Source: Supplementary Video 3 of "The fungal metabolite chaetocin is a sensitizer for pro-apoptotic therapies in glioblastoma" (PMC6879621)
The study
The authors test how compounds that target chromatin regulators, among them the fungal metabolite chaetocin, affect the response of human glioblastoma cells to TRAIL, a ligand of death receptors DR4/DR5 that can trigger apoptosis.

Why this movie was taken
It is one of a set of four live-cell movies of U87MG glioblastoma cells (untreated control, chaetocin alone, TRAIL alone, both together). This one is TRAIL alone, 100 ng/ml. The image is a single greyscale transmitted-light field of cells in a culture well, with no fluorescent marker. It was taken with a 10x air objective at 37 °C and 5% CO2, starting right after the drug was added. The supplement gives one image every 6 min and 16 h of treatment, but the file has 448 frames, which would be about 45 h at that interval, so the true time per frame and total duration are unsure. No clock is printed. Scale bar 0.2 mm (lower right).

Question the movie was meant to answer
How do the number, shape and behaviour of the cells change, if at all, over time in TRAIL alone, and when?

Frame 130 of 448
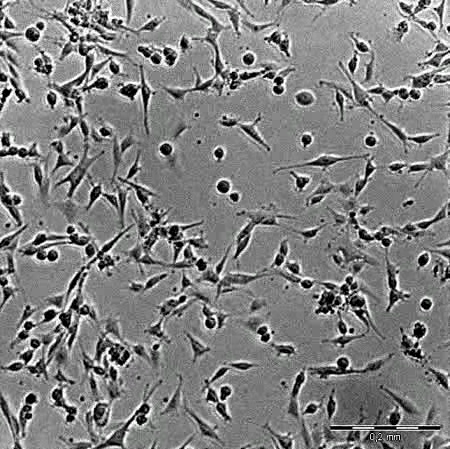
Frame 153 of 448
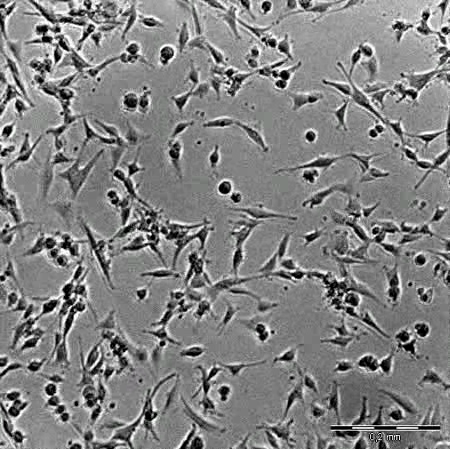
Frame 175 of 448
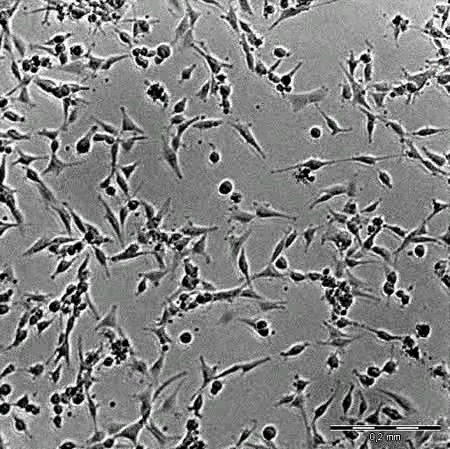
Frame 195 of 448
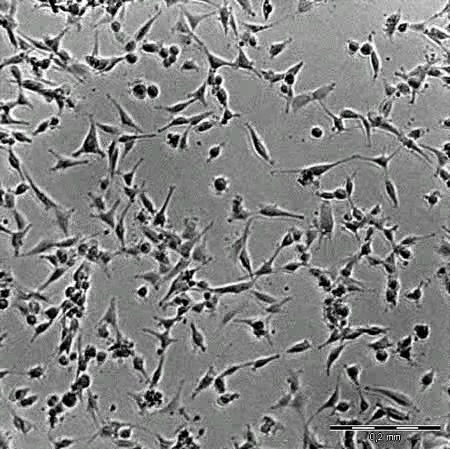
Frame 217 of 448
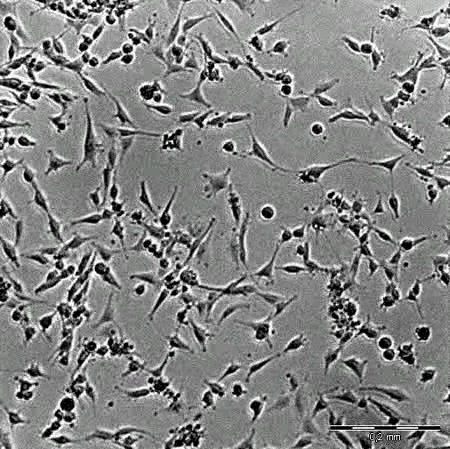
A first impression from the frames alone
A furrow forms after a long delay, regresses, and the cell respreads as one. Frames: the cell is round by frame 124, pinches into two lobes only at 180-182, is ragged at 187, one smooth sphere by 193, and one polygonal cell by 213. Most clear divisions took 17-32 frames of rounding. Inference: delayed mitosis followed by failed cytokinesis, leaving a binucleate or tetraploid survivor. Whether TRAIL or sublethal caspase activity contributes is unknown.

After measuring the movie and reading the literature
One tumour cell fails to split in two
One glioblastoma cell in the TRAIL movie (1 of 13 scorable division attempts there) stayed round unusually long, pinched into two lobes, blebbed and became one cell again, but a probable similar failure in the untreated movie gives no reason to blame TRAIL.

No marker in these movies shows DNA, nuclei or the furrow ring, so two nuclei, doubled DNA and mechanism are untested. What can be seen is the shape of one cell.

That shape change is real. A spindle-shaped U87MG cell in the TRAIL field rounds up at frames 122-126 and stays a smooth bright-edged sphere, the usual look of a mitotic cell, for 55 frames. Eleven clear divisions in the same movie took 14-31 frames, median 22. At 179-182 it elongates and pinches into two lobes. It is ragged at 183-189, one smooth sphere by 192, and one flat polygonal cell by 210-214.

Did a daughter leave or die? Cross-section says no: 112-118 pixels before and 109-113 after, whereas four ordinary divisions gave daughters of 43-65. One measure leans the other way: summed darkness in a fixed box fell 15-18%. The box includes part of a changing neighbour, so I give it less weight, but a small loss is possible. The cell is followed alone for only about 20 more frames.

The best reading is a long mitosis that ended in failed cytokinesis: 1 of 13 scorable attempts in this movie. Slippage with heavy blebbing, without a true furrow, is the main rival.

Neither TRAIL nor the delay is supported as the cause. In the untreated control, against about seven clear divisions, one cell was round from frame 1 to 110, broke into several lobes and drew back into one body by about 134-137, though its later fate is crowded. Long rounding with ragged blebbing also does not require failure. Another TRAIL cell was round for about 59 frames, went ragged and then appeared as two bodies, and a FasL cell round for 48 frames did the same and clearly gave two cells. A lobed chaetocin cell stayed in pieces. Two more TRAIL cells were suggestive but not countable. The numbers cannot give a rate, and scoring was not blinded.

Clock time is unresolved: 55 frames is about 2 h or 5.5 h, depending on whether the stated duration or interval is right.

The source paper uses these movies for cell counts. I found no division failure in its searched text, Figs 1-3 or searched supplement, whose cell-cycle assay omits TRAIL. Daughters fusing back into a binucleate cell are already described, with a low baseline of failure elsewhere. TRAIL survivors carrying caspase-dependent mutations are known by another route. The event is genuine, single and ordinary.

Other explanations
1. Mitotic slippage with heavy blebbing and no real furrow. For: ragged lobes at 183-189, no DNA label. Against: symmetric waist at 181-182. About 0.17; cannot be separated here.
2. Division completed, one daughter or a piece lost, dead or merged with the neighbour. For: the neighbour changes shape at 184-194; summed darkness falls 15-18%. Against: a gap and halo persist, and the sphere keeps mother size. About 0.08.
3. Apoptotic-type blebbing with recovery, not mitosis. For: caspase-3/7 activity about 5-6 fold with TRAIL alone. Against: long smooth sphere, then bilobing; ragged blebbing also seen in cells that then divided and in an untreated cell. About 0.07.
4. Movie artefact. Against: no duplicate frames, steady lag curve. About 0.01.
On cause, a separate question: TRAIL raises failure, about 0.05; not excluded, no positive evidence.

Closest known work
Nearest, PMC4891019 (opened): time-lapse of RPE-1 and LC-HK2 cells in which two daughters fused back into a binucleate cell, and multipolar divisions were often followed by fusion. Same: division undone, one cell left. Differs: asbestos fibres, labelled chromatin in LC-HK2, regression later at the bridge stage.
PMC5520019 (opened): cytokinesis failure with multinucleation, 32% in Brca2-null versus 5% in complemented cells, after PARP inhibition. Same: failure with a low baseline. Differs: drug and cells.
PMC5680576 (opened): TRAIL-provoked mutations in survivors need caspases and CAD; no passage returned for mitosis, cytokinesis or ploidy terms reported cytokinesis failure after TRAIL. Differs: DNA damage, not division.
PMC3142233 and PMC11090133: abstracts only.
Left as new: only that one such event is visible in this U87MG TRAIL movie; no new mechanism.

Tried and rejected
Lost or merged daughter: made unlikely by cross-section, though summed darkness points weakly the other way. Duplicate frames: none. Interleaved focal planes: no dip at lag 3. Long rounding predicts failure: rejected, two long-rounded ragged cells seem to divide. Possible further TRAIL cases, not counted: cell at (x 175, y 198), round to frame 59, enters a clump; cell at (x 271, y 433), frames 179-214, bilobes twice and may end as one, near the edge. Control cell round 281-390 joins a clump. Chaetocin cell round 17-41 splits into unequal pieces without re-forming one sphere. Rates by condition: not measurable, because many tracks are clumps, dead bodies or broken tracks. One unblinded scorer.

